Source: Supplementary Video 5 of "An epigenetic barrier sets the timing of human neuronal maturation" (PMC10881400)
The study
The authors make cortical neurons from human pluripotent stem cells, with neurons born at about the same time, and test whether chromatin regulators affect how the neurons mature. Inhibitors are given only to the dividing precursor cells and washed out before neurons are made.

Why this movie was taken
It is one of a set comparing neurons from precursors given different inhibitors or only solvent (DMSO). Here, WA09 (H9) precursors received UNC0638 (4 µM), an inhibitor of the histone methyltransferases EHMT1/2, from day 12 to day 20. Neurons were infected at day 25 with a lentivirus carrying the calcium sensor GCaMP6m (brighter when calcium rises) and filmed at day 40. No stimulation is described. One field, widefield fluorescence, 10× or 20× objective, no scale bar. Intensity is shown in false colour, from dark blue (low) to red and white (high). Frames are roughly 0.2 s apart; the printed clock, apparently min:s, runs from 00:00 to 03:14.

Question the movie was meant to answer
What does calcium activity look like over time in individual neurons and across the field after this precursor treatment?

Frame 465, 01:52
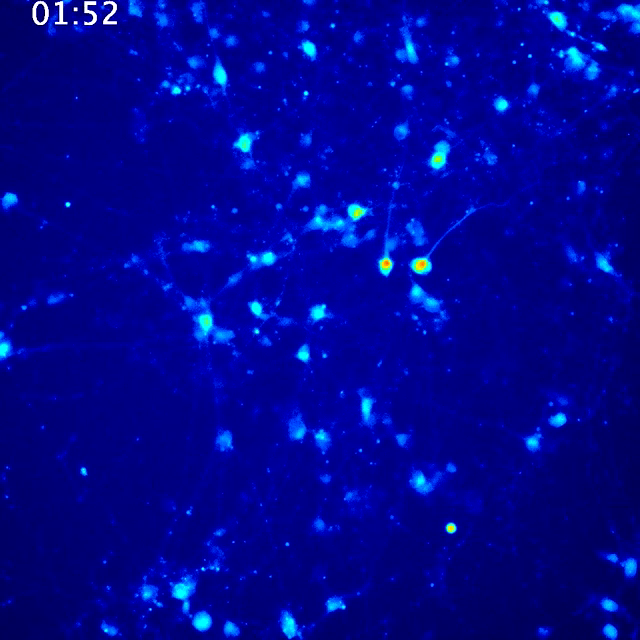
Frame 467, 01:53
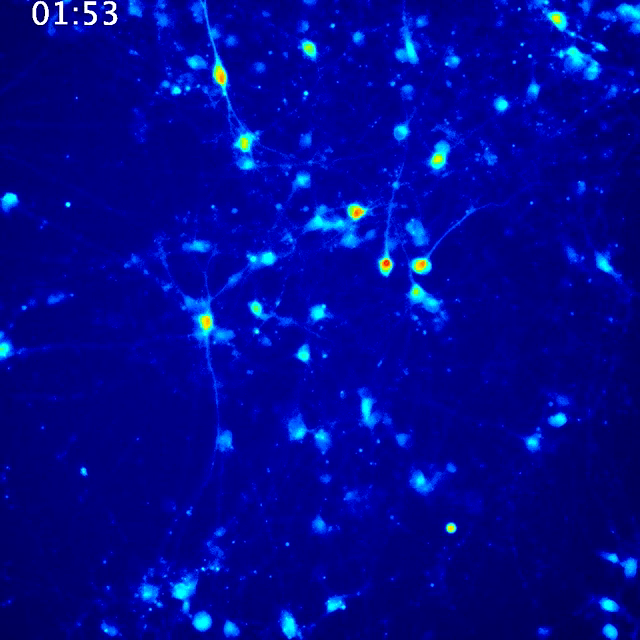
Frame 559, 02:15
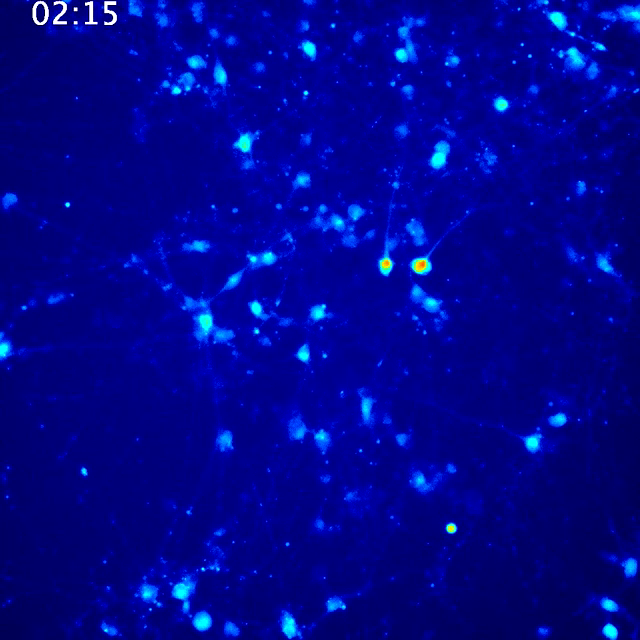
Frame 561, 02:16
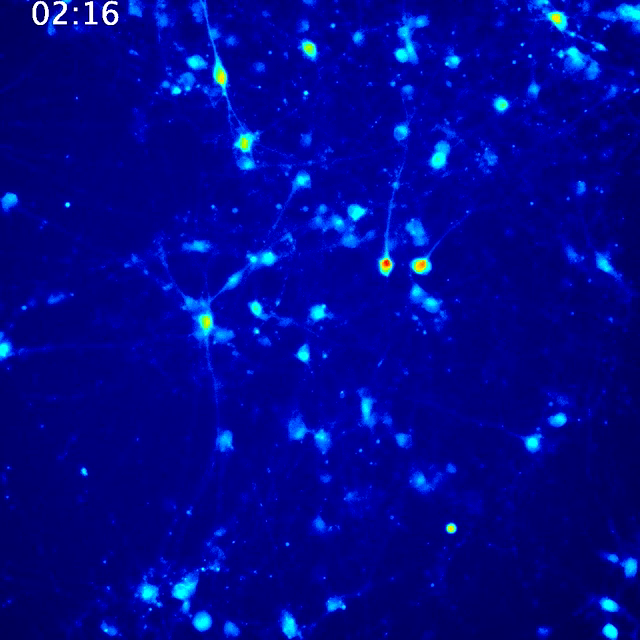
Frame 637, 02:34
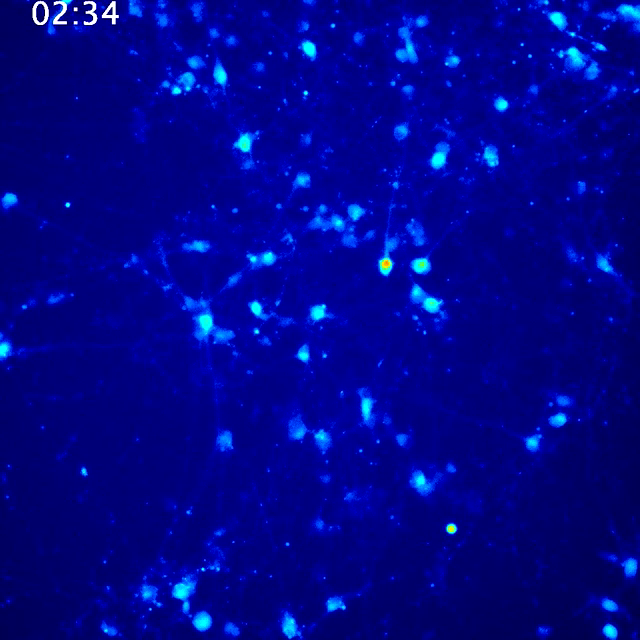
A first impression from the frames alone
Calcium in one neuron falls while the network bursts, then jumps once the burst ends. Seen: this soma is high at 01:52-01:53, clearly dimmer at 01:56 while the branched and brightest neurons near saturation, lowest near 02:00, and high again by 02:01. It also dims a little at the tenth burst peak. Inference: recruited inhibition, afterhyperpolarization or depolarization block could stop its firing during bursts, with a rebound afterward. Known: GABA can still depolarize immature neurons, so inhibition cannot be assumed. It joins the 02:35 burst, so any suppression depends on state; only about two episodes support it.

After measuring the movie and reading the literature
An out-of-step neuron, not shown to be silenced
One neuron's calcium really does fall during one network burst and jump as it ends, but the fall is the usual fading of a discharge that began before the burst, and tests across all bursts find no sign that bursts suppress this cell.

First, what speaks against a simple answer. This cell's transients are not clearly random in time: 6 of 7 start just before a burst or on its falling side, where 2.5 are expected (p=0.008). The window was picked after looking, and neither half is significant alone, so it is a lead, but I do not claim independence. Its late decays are also much slower than its early ones, so decay rate is only a rough guide.

Most neurons here share bursts: 68 of 78 active cells change with the network. The round soma beside the brightest neuron rises with only 3 of 12 burst onsets, against 12 of 12 for each of four network cells. It has small early rises, large transients near frames 345 and 421, a pair around burst 9, a long elevated period, and one transient with the 02:35 burst.

The burst 9 sequence is real. Calcium peaks at 469, reaches a minimum at 493 and leaps by 497 while neighbours are high and then falling; background is flat, the cell is unsaturated and does not move. The stills hid the start: this cell lit up at 461-463, before the others at 465-467. What followed looks like clearance, with time constants of 5.3-6.4 s and then 3.0-4.0 s, against 2.2-3.8 s after its earlier transients. The fall paused when the network had its second sub-burst, closer to weak excitation than inhibition. In burst 7 it launched a large transient near the network peak. In burst 10 a decline already under way kept its slope.

Across the movie it falls within 9 of 12 bursts, just what shifted timing gives (p=0.67), and its drive is unrelated to the network's (r=-0.013, p=0.48). When I removed its drive during bursts 9 and 10 only, the same test detected it (p=0.013), so suppression of that size would have shown. No cell in any of six movies changed against the network by the derivative test, though a single episode elsewhere would be missed.

The paper reports higher amplitude and synchrony after EHMT1/2 inhibition, as summary points; the figures I viewed show no single traces for this condition. Human stem-cell neurons that stay outside network events are known (PMC5845705). Seen: one out-of-phase cell and one striking burst. Untested: cause, mechanism, spiking and any role of the inhibitor. Bursts suppressing this cell is not supported.

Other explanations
1. Burst-edge firing: the cell tends to start just before or on the falling side of bursts and pauses in the core, from weak timed input, inhibition with rebound or depolarization block. About 12% altogether, of which recruited inhibition with rebound about 4% and depolarization block about 3%. For: 6 of 7 onsets at edges (post hoc p=0.008); at 487-493 drive is near zero, then the jump. Against: transient at 421 near the burst peak, participation at 639, pause in decay at the second sub-burst, no effect at burst 10, suppression tests null with a working positive control. The paper states a minor GABAergic population and 8 mM K+ imaging buffer, so neither mechanism is impossible.
2. Afterhyperpolarization after its own 463 discharge: about 6%. Fits the pause, but then the burst is incidental; not separable here.
3. Background, saturation, motion, bleaching or colour scale: under 2%. Ring flat, target unsaturated, fixed position, neighbours rising meanwhile, raw colours agree.

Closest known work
Nearest opened: PMC5845705 (passages). Same: human PSC-derived networks, synchronous, loosely synchronous and asynchronous calcium activity, single neurons not taking part in synchronous events (linked there to strong GABA depolarization). Differs: other line and dye, pharmacology, no EHMT1/2 inhibitor. Left as new: only one cell's sequence of fall and jump in one burst, and a post hoc hint of burst-edge onsets; neither was found in the passages read.
PMC4877528 (opened, passages): review, correlated and uncorrelated slow calcium transients in developing cortex; rodent tissue.
PMC9399774 (opened, one passage): silent and active neurons in developing cortical cultures; no burst suppression in that passage.
PMC4673430 (not opened, abstract opening): channels that fire just before network bursts; lead only.
PMC13171287 and PMC12295800 (not opened, abstract openings): weakly coupled 'soloists' in macaque cortex; interneuron depolarization block in slices; leads only.

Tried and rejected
Fall faster than the cell's own decay: rejected for baselines 45-72 except that at 72 the 485-493 value (2.1 s) only overlaps the isolated ones (1.4-2.2 s). Against my reading: late decays are far slower (tau about 11 s at 655-689 for baseline 52; 13-21 s around burst 10 and 641-665), so a single passive decay constant does not hold, and relative to those the 485-493 fall is fast; residual firing could explain both. Cell as burst leader: 3 of 7, p=0.074; strictly leading 2 of 7, p=0.13. Falling phase alone: 3 of 7, p=0.25. Joint edge test: 6 of 7, p=0.008, post hoc, kept as a lead. Negative trace correlations in Videos 1 and 6 (5 and 2 ROIs below -0.2) have no negative derivative counterpart. First spike-in used idealised noise; repeated on the real trace. ROI at (114,15) is the printed clock.

